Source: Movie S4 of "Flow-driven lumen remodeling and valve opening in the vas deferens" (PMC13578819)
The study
The authors image the vas deferens, the muscular duct that carries sperm away from the epididymis, in living mice and in isolated tissue. They apply phenylephrine (PE), an adrenergic agonist that acts on smooth muscle, and examine the duct wall and the sperm inside.

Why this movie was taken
It is the Pih1d3 knockout counterpart of a wild-type movie (Movie S3). Pih1d3 knockout males make sperm that cannot swim. The preparation is an isolated vas deferens that keeps the cauda epididymis at its proximal end and is cut at its distal end. In the ex vivo assays, 5 µL of 10 µM PE was applied uniformly to the tissue. It is a single colour view under a bright-field stereomicroscope, with no fluorescent marker. The two frames seen carry no labels, clock or scale bar; the moment of PE addition, the frame interval and the scale are not given for this movie. Many frames in the file are repeats.

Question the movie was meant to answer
How do the isolated duct and its contents behave when PE is added, if the sperm cannot swim?

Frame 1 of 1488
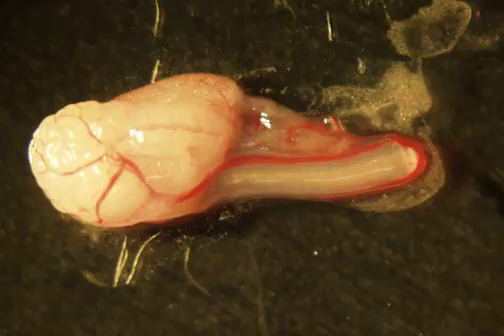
The vas deferens is a muscular delivery tube. Sperm wait in the cauda epididymis, the swollen, pale, vessel-covered mass that fills the proximal end here, and the duct leaves it as a straight, thick-walled cylinder ending at the cut distal face. At emission, sympathetic nerves normally release noradrenaline and ATP. Noradrenaline acts on α1-adrenoceptors, raising calcium in the smooth muscle, so that the wall contracts and squeezes luminal contents along. PE stands in for the noradrenaline signal.

The knockout separates wall from cargo: PIH1D3 helps preassemble axonemal dynein arms, so without it the flagella cannot beat. Any transport of these sperm must come from the duct or fluid movement, not from swimming.

For now the duct looks uncontracted: it is extended and smooth in outline, with no constriction along it, though a single frame cannot measure tone or show whether PE has arrived. A pale streak along its axis probably marks the lumen and its contents, but could partly be surface shine. Blood lines the duct's margins and curves round the cut end, in vessels or as leakage. No distinct plug protrudes from the opening. The grainy film nearby is of unknown origin, so it cannot be counted as expelled sperm.

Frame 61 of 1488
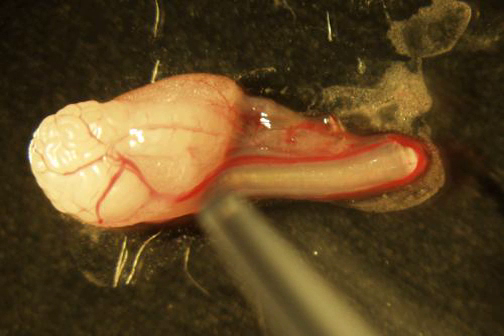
The duct is still at rest, which gives a baseline before the drug acts. From the start until the pipette arrives, the wall keeps the same length, width and smooth outline, and no constriction travels along it. This fits what is known of isolated mouse vas deferens, whose smooth muscle is mostly quiet without nerve or agonist drive, although repeated frames make the true length of this rest uncertain.

A pipette tip has now come in beside the junction of cauda and proximal duct, probably to deliver PE. No released liquid can be made out, so PE may not yet have reached the muscle. Even once it has, it must diffuse through the outer connective tissue, bind α1-adrenoceptors and raise calcium before the wall shortens.

Nothing emerges from the cut end, and the grainy film around it has not grown, so there is no sign of sperm leaking out at rest. The thin bright line along the duct fades gradually before the pipette comes into view, while the wall beneath does not move. It was therefore most likely shine from a wet surface; the broader pale band persists and may still be the lumen.

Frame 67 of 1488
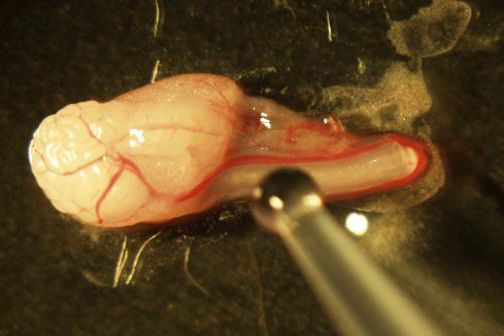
The duct's smooth muscle is still at rest, but the agonist is probably about to reach it. A rounded drop, presumably the PE dose, has swelled at the pipette tip over the proximal part of the duct. It is still round and attached to the tip, so it does not appear to have spread over the tissue. Until it does, few α1-adrenoceptors should be occupied, and no contraction is expected.

The tissue fits this: the exposed wall keeps its calibre, the cut end has not drawn back toward the cauda, and the cauda's coils and vessels have not shifted. The stretch beneath the drop is hidden, so a local constriction there would be missed.

Nothing leaves the cut lumen; the bright spot and haze beside the duct are probably light focused through the drop, not expelled sperm. Because the drop sits over one region, PE may reach the proximal muscle first, unless the fluid quickly spreads along the whole surface.

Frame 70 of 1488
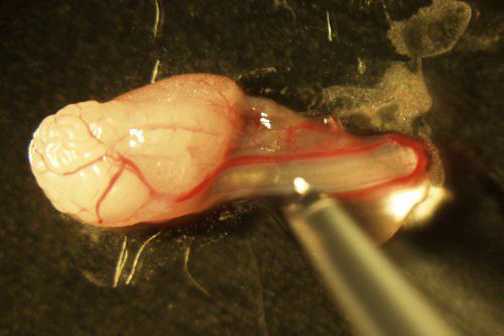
The duct's muscle has now probably received its PE. The drop has left the pipette tip and run along the duct, pooling against its distal half and around the cut end, where a new liquid edge and glare appear. Wetting has also removed the shine from the duct wall. This makes the earlier idea of a proximal-first dose less likely, because the distal muscle is bathed almost at once, though coverage of the cauda is unclear.

The wall has not visibly answered yet. The cut end stays in place, and the stretch that the drop had hidden shows no constriction. Small changes in apparent width and the faint lengthwise lines could be refraction by the new fluid. A short lag is expected while PE diffuses through the outer connective tissue and receptor signalling raises calcium.

The bright patch beside the cut end is most likely light on the liquid surface, and the reddish tint nearby probably blood seen through it or washed out. Neither shows sperm release.

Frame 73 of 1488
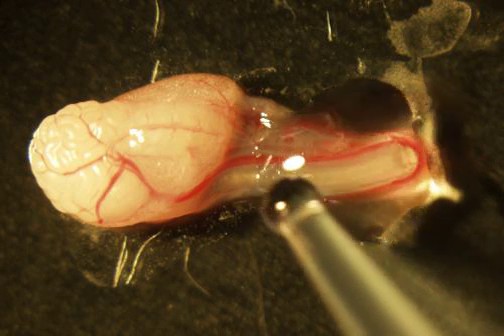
The duct's muscle is now bathed in the PE solution on both sides but has not yet contracted measurably. The fluid has spread from the distal half across the mesentery alongside, hiding much of the grainy film there behind a smooth, dark liquid surface. Agonist should therefore be entering the wall around most of its exposed circumference. The cut end stays essentially in place and the duct keeps its calibre, with no ring of constriction, so receptor binding and calcium release have probably not yet built enough force to shorten it.

The margin blood looks thinner and paler around the cut end. PE can constrict vessels, but dilution and refraction by the arriving fluid are likelier explanations so soon, especially as the cauda's vessels look unchanged.

The cut face is clearer through the fluid, with no emerging plug or stream. A new dark, round body has swelled at the pipette tip and looks like the first drop did before it ran off, so a second portion of the dose is probably forming and delivery is not finished.

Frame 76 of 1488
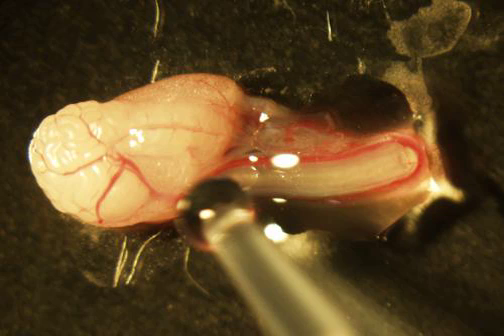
The duct's muscle still shows no measurable contraction, while the wetted zone is being extended toward the cauda. The pipette has moved from the middle of the duct to its junction with the cauda, and fluid now lines the flank it left. The drop at its tip has moved with it and looks larger, so more solution is being pushed out. This sweep fits an attempt to dose the tissue evenly, so proximal muscle may meet PE slightly later than distal muscle.

The stretch of wall just uncovered is smooth and unconstricted, the cut end has not drawn back, and the pale core keeps its width. Receptor signalling may have begun in the distal wall, but any force is still too small to see. The small vessels in the mesentery beside the duct look redder and more looped, probably through refraction by the new fluid rather than a vascular response. No contents emerge from the cut end.

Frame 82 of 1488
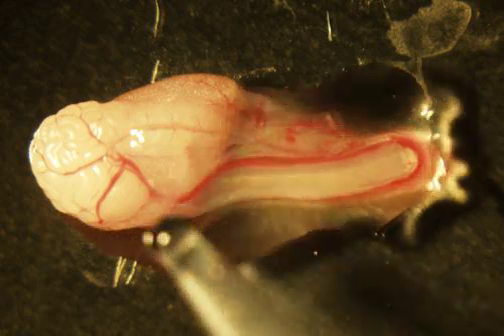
The PE dose now surrounds the whole duct, from the cauda junction to the cut end, and its muscle has still not visibly contracted. The second drop at the pipette tip swelled further, then emptied, and fluid ran under the cauda's flank and past the cut end.

The proximal duct, now uncovered, curves smoothly out of the cauda without a constriction, and the cut end holds its place. The duct looks paler and perhaps slightly broader, but this appeared as the fluid flooded it, so refraction and lost surface shine explain it better than relaxation. Receptor signalling is probably building while PE diffuses inward, with proximal muscle only a little behind distal.

The cauda keeps its surface highlights and vessel pattern, so its upper face may be less exposed, and its far pole has no fluid around it yet. Beyond the cut end, bright lobes follow the new liquid edge; no stream connects them to the lumen, so they are not evidence of expelled sperm.

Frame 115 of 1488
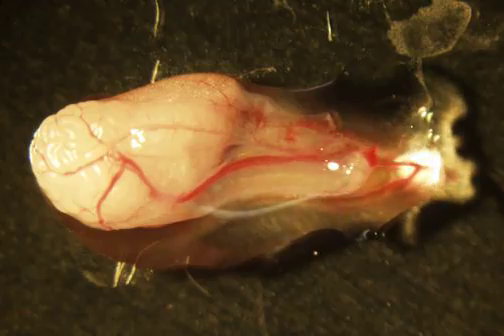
The duct's smooth muscle has now contracted, and the main result so far is shortening. The cut end holds still until about frame 94, after the pipette has left, then kinks and draws back at a nearly constant pace toward the still cauda, taking off roughly a fifth of the visible duct length. The lag after the first fluid contact, about 25 frames, leaves room for PE to diffuse in. PE has probably raised calcium through α1-adrenoceptors, with the outer longitudinal layer pulling the free end in. Sperm motility is not needed for this wall response.

The blood-lined rim does not retract evenly. It kinks at the cut corner and leaves a pointed loop behind, so the surrounding sheath or mesentery is probably tethered while the muscular tube slides back.

No travelling ring or local pinch is visible, which suggests broad activation rather than peristalsis, though circular tightening could be masked by thickening. No pale stream bridges the gap behind the cut end. The bright patch beyond it and the thin pale line along the flank are more likely reflections from the fluid surface than expelled sperm.

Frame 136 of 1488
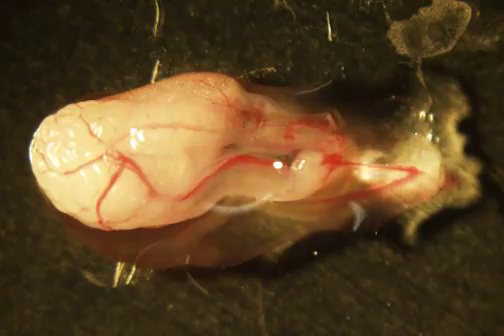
The duct's longitudinal muscle is still pulling, and the tube now buckles as it shortens. The cut end slides back by roughly another fifth of the length it had left, while the cauda hardly moves, so the duct is now only about three-fifths of its resting length. The pull stays steady until about frame 131 and then slows sharply, as if the muscle is nearing its shortest length or meeting resistance; repeated frames blur the true speed. The wall thickens and rounds into a blunt distal knob, as expected if tissue volume is conserved. A crease forms behind the knob, the margin vessel becomes wavier, and a gap opens under the proximal duct. The crease looks like a fold from uneven shortening or tethering, but local circular contraction is possible.

The tethered vessel loop lengthens as the tube withdraws, supporting the sliding suggested earlier.

As glare fades beyond the cut end, a soft, cream mass remains around the loop's tip. I attributed this patch mostly to reflection, but it could include expelled contents, fat or sheath. No stream is seen leaving the lumen, so expulsion is unproven. The pale wisp beside the duct is probably a surface reflection.

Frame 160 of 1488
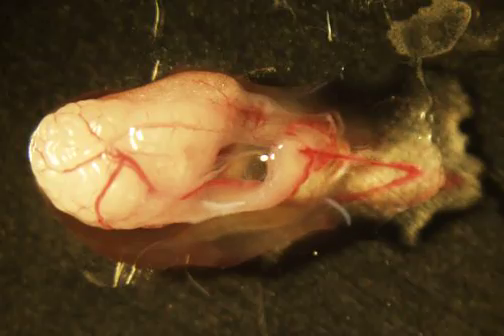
The duct's muscle stays contracted, but its response now shows mainly as bending rather than straight retraction. Its shaft swings away from the neighbouring vascular tissue while its distal part curls back toward it, turning the tube into a smooth hook. A wide gap opens inside the bend, and the gap I noted under the proximal duct closes. The cauda and the tip of the vessel loop barely move, so the tube is probably shortening against an attachment near its end. Stronger longitudinal pull on the inner side could also curl it.

The crease behind the distal knob opens into this curve, which favours a fold over a local ring of circular contraction. The wall stays thick and even, with no travelling pinch.

As glare fades beyond the bend, granular cream material is exposed between the duct and the loop. It could be fat, sheath or released contents. The cut opening is not clearly visible and no flow is seen, so sperm expulsion remains unproven.

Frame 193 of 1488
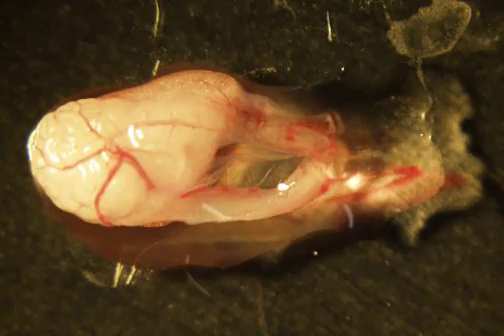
The duct's muscle keeps its shortening while the tube loses its strong curl. The distal segment unbends from a hook into a shallow arc, most clearly in the second half of the interval, but its length along the midline hardly changes, so this is a change of shape rather than clear relaxation. Its end swings away from the neighbouring vascular tissue and somewhat away from the cauda, widening the gap inside the bend and exposing fine strands, probably mesentery. A shift in tension between sides of the longitudinal muscle, or a slipping attachment, could uncurl it.

The cauda rolls very slightly toward its mesenteric side over the same interval, so the duct's pull is probably reaching it. The distal wall looks slightly slimmer, and the vessel limb running from it to the anchored loop becomes shorter because the end has swung closer to the loop; a little loss of force cannot be excluded. The duct remains far shorter than at rest, so much of the PE response persists.

A brilliant spot appears and grows just beyond the duct's end. It is probably glare from tilted, wet tissue; with no visible stream from the lumen, it does not show sperm release.

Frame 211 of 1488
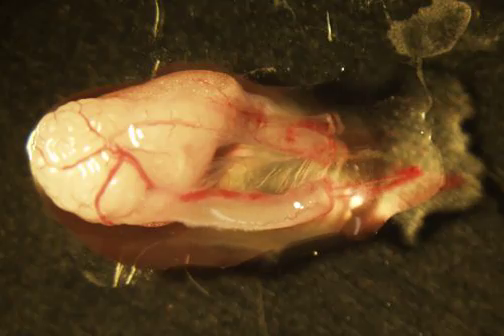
The duct stays strongly shortened while its distal end keeps swinging away from the neighbouring vascular tissue, steadily rather than in a jerk. The curl is nearly gone, yet the tube gains no obvious length and its distal wall looks as thick as before or slightly thicker. Sustained longitudinal contraction, with tension redistributed around the wall or an attachment giving way, fits this better than relaxation. Slight rolling of the tube could also contribute, as more of the vessel along its inner margin comes into view.

Fine strands between the end and the vascular tissue are drawn out, probably mesentery resisting the swing. The vessel running to the anchored loop straightens again, also arguing against slackening.

The blunt end, rimmed by a vessel, is now more exposed, and pale strands lie just beyond it. They could be sheath, glare or a little released content, but no flow from the lumen can be followed, and the cauda remains still.

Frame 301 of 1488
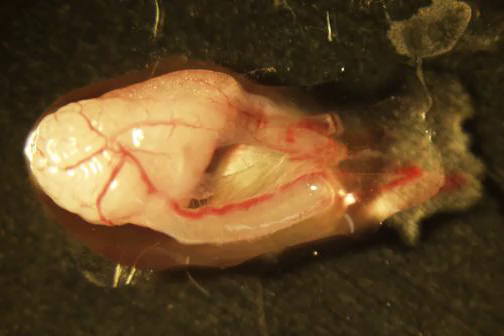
The duct's muscle holds a sustained contraction, with its remaining movement going into bowing rather than further shortening. The shaft moves away from the cauda and vascular tissue, while the distal end stops swinging outward and tips slightly back toward them. Most of this occurs early in the interval, then the shape settles. The wall stays thick and the end gains no clear distance from the cauda, so adrenergic tone probably persists, with tension now balanced against the mesentery.

The mesentery opens into a pale, strand-crossed fan beside the shaft, and the inner-margin vessel is exposed as a wavy line. This supports slight rolling of the tube; the waviness fits a passive vessel gathered along shortened muscle. The vessel link to the anchored loop fades almost completely, perhaps stretched empty of blood, turned out of view or parted.

The end is a smooth, rounded rim with unchanged glare beyond it. No stream or plug appears, so contraction is clear but sperm expulsion is not.

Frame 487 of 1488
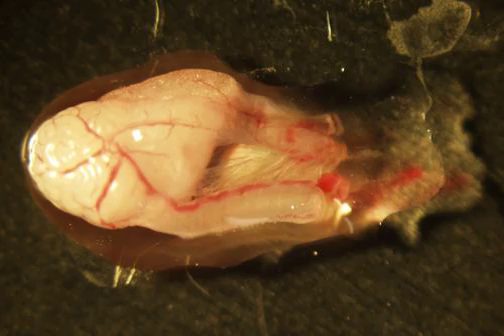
The duct's muscle stays contracted and now straightens. The bow flattens and the blunt end draws back slightly further toward the still cauda, while faint crosswise ridges appear along the shaft. They are probably folds in the outer wall as longitudinal muscle shortens beneath it, since no ridge travels as a peristaltic ring would.

The new event is vascular. Late in the interval, blood appears where the margin vessel meets the duct's end, then swells quickly into a rounded, two-lobed bulge. The vessel beside the duct becomes straighter and thinner distally, so blood is probably being driven out by wall squeeze or by PE-induced vasoconstriction. The bulge could be blood escaping or a distended vessel segment. An escape there would favour a parted vessel link among my earlier options.

The end's rim opens into an amber, translucent taper, and a cream-yellow strand extends beside the glare. This could be early luminal discharge, but sheath or reflected light remains possible, because no flow can be traced from the lumen.

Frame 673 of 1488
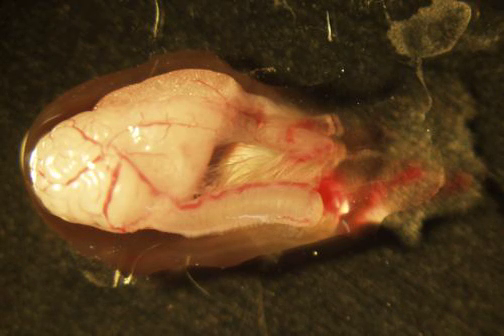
The duct's muscle holds its contraction at nearly constant length, with the blunt end in place and the crosswise wall folds persisting, so PE-driven tone is sustained rather than fading. The main change is blood loss: the rounded bulge at the duct's end gradually loses its outline and becomes a diffuse red plume around the rim and along the tissue beyond, nearly doubling its area beside the rim. That favours blood escaping from an opened vessel over a distended segment. Over the same interval the vessel that crosses the cauda to the duct's base pales and narrows, losing about half of its red area, and the margin vessel fades a little. The vessels upstream are thus probably emptying; squeeze from the shortened wall, vasoconstriction by PE, or drainage through the open end could each do this, and slight turning of the vessel out of view may add to it.

The cauda, which had rolled slightly while the duct hooked and unhooked, shifts a little further and rolls, carrying its vessels along, and its coils stand out in finer relief. The steady pull of the duct probably drags it, although contraction of its own tubule muscle or thinning of the surface fluid could contribute.

Blood now veils the amber taper and cream-yellow strand I suggested might be early discharge. With no pale stream or accumulating mass, sperm release remains unproven; the only outflow that can be recognised is blood.

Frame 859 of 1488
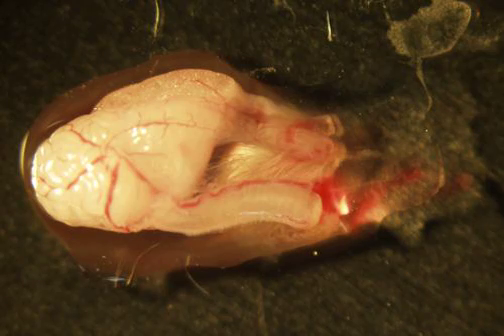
The duct's muscle holds its shortened state, and what little movement remains is slow bending. The blunt end stays about as close to the cauda as before, but the shaft gradually bows toward the mesentery while the end tips the other way, leaving a shallow arch. With no gain in length, this looks like tension shifting between sides of the longitudinal muscle, or against its attachments, more than relaxation. The crosswise ridges look softer, which could mean slight easing of the folded outer wall or merely a changed angle to the light.

Blood beside the rim reaches its greatest extent early in the interval and then shrinks slightly, and its patches farther out are no larger. The vessel crossing the cauda to the duct's base has lost most of its remaining red. Escape has therefore probably slowed because the vessels have emptied or constricted, with earlier blood diluting or settling. The cauda barely moves, so its earlier drift has nearly stopped.

Faint mottling shows beneath the duct's end, perhaps sheath or blood-stained fluid. In the last few frames a small, cream, opaque lobe also appears over the amber taper at the lower part of the rim. It could be the first discharge of luminal contents, but it is too small to tell from sheath, and no flow from the lumen can be followed.

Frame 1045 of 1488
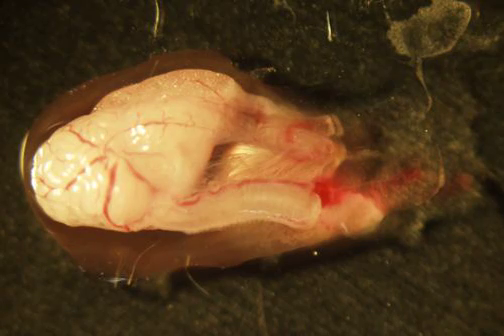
The contracted duct now probably discharges its contents: a cream, opaque mass builds up just beyond the cut end while the duct hardly moves. From the small lobe at the lower part of the rim it grows steadily outward and ends as a broad, rounded lobe, hiding the glare and much of the blood beyond. Its front moves out smoothly, without pulses, and growth away from the rim without matching duct movement fits dense luminal material being pushed out better than sheath drawn into view. The mottling beneath the duct stays where it was, so it is separate from this mass.

If these are sperm, the immotile knockout cells are being moved by muscular squeeze and the fluid around them. Sustained circular tone could keep lumen pressure up although longitudinal shortening has finished. The duct keeps its length and crosswise folds, with no travelling ring, and the cauda barely changes. The opening itself is not resolved, so swelling or unfolding fat or sheath remains possible.

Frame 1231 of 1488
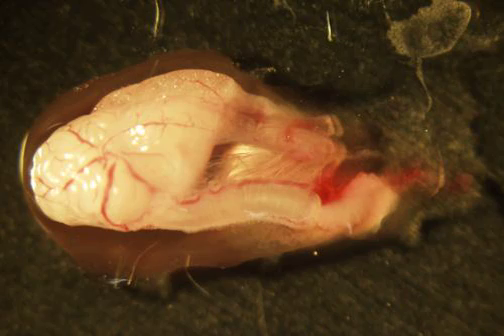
The shortened duct probably keeps discharging its contents: the cream mass at its cut end grows steadily outward and toward the mesenteric side, roughly doubling its visible area into a larger, bulging lobe, while the duct scarcely moves. The lobe's base merges with the lower rim, and its advancing side pushes into the escaped blood, leaving a sharp boundary. That favours new material being added from behind over blood or fluid simply clearing from tissue already there.

The mass stays cohesive, with no pale cloud spreading from it, as expected of densely packed sperm in viscous luminal fluid. In the wild-type counterpart, cream material leaves the cut duct as a cloud that spreads at once. Loss of swimming could be one reason for the difference, but the way the duct was cut, the paste's thickness and the fluid around it may differ too, so cohesion in one preparation is not a test of motility.

The wall keeps its length, with no travelling ring, so sustained tone probably maintains lumen pressure. The cauda shows no obvious emptying and may feed little of this outflow. Unfolding or swelling sheath remains possible, since the opening is still unresolved.

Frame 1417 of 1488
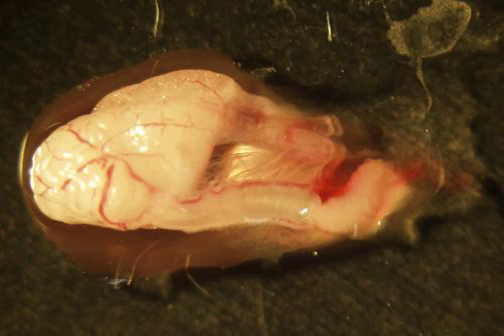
The contracted duct probably still pushes luminal contents out. The cream mass advances slowly, without visible pulses, beyond the cut end and toward the mesenteric side, while the duct's length and crosswise folds stay the same. Material added from behind fits this: the mass remains broad at the rim as its far side moves outward. Sustained wall tone, rather than rhythmic peristalsis, would explain such steady output, and immotile sperm, if that is what the paste holds, would be carried passively.

The mass now looks like a thick, bent rope with a knobbly leading edge and a deepening reddish line along it. Blood trapped in a fold of stiff paste could make that line. A vessel could too, so the inner duct lining or sheath bulging out as the outer muscle retracts remains an alternative.

The mass still sheds no pale cloud, and the cauda shows no clear emptying. New glints at the rim and the mass's edge probably mark thinning surface fluid.

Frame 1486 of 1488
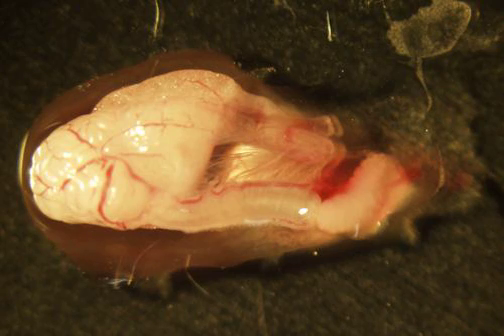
The contracted duct is probably still extruding luminal contents as the movie ends, but slowly. The cream rope's knobbly tip creeps a little farther toward the mesenteric side, narrowing the blood-filled gap there, while the rope stays broad at the rim and the duct keeps its length and crosswise folds. With no pulse or travelling ring, sustained adrenergic tone still explains the advance best, although slow spreading of paste already outside could contribute.

The reddish line along the rope persists and seems to join the blood beyond it, which fits blood trapped in a fold but does not exclude a vessel in everted lining or sheath. The cauda stays still and shows no emptying.

Overall, the PE-treated knockout duct shortened strongly and later probably discharged a cohesive mass. If that mass holds sperm, wall force and fluid movement can deliver them without swimming. Its contents were not identified here, and whether motility changes the amount or speed requires comparison with the wild type.

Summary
The vas deferens delivers sperm by contraction of its muscular wall, a thick circular layer between longitudinal layers (PMC3749770). PE mimics sympathetic noradrenaline: known α1-adrenoceptor signalling raises calcium in smooth muscle, and in isolated mouse vas deferens much of PE's effect comes from noradrenaline it releases from the nerve endings (PMC9546997). Times are frame numbers, since repeated frames prevent conversion to seconds.

The duct was quiet in frames 1–67. PE solution, presumably, reached it from about frame 70 in two portions and surrounded it by 82, without visible contraction; fluid crept round the cauda's far pole only later, by about 487. From about 94 the free end retreated steadily toward the cauda, slowing after about 131, as expected of longitudinal muscle. By 136 the visible duct was roughly three-fifths of its resting length, and it stayed so. It then hooked, uncurled and bowed (136–301), probably pulling against its mesentery, and the cauda rolled slightly. Crosswise folds appeared by 487. Blood bulged at the end from about 424 and spread by 673, while the vessel crossing the cauda to the duct's base paled. A cream mass appeared beyond the cut end shortly before 859 and grew smoothly, gradually slowing, until 1486. It is probably extruded luminal content. No travelling ring of contraction appeared, and the cauda did not clearly empty.

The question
The movie answers this partly. The wall's response is clear: after PE, a duct whose sperm cannot swim shortens strongly and stays short (compare frames 76, 136 and 673), so wall contraction does not require sperm motility. The fate of the contents is less certain. A cohesive cream mass appears at the cut end and enlarges (1045, 1231, 1417, 1486), which probably means immotile sperm are pushed out passively. However, the opening is unresolved and no sperm are identified, so everted lining or sheath remains possible.

The companion movies support passive transport. In wild type (Movie S3) the duct also retracts first, by about 2 s on that movie's clock, and cream material follows at about 16 s, but as a spreading cloud. In the living knockout (Movie S2) the duct becomes more opaque and cream, as if filling with sperm. These are single preparations without an untreated control, and this movie has no clock, so neither the amount nor the delay can be compared between genotypes.

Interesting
First, shortening was nearly complete long before the mass appeared, and the wild type shows the same order. Longitudinal contraction and expulsion may be separate phases, with slow circular tone or viscous contents delaying outflow. I am fairly sure of the order, less of the cause. Imaging calcium and lumen diameter together, with and without prazosin, would test it.

Second, the mass is about as wide as the contracted duct, carries a reddish line, holds together unlike the wild-type cloud and grows without clear emptying of the cauda. It may be partly everted mucosa, or a paste that immotile sperm cannot loosen. I am unsure. Histology, sperm counts and a dye loaded into the lumen would distinguish these.

Third, blood spread at the duct's end before the mass was obvious, while vessels upstream lost their red. The wild type also bled at the cut end after contracting, so this does not depend on the knockout. Wall squeeze, PE-induced vasoconstriction or simple drainage may have emptied a cut or torn vessel. I am fairly sure blood escaped, but not why. Measuring vessel diameter during PE, with wall shortening mechanically prevented, would separate these causes.

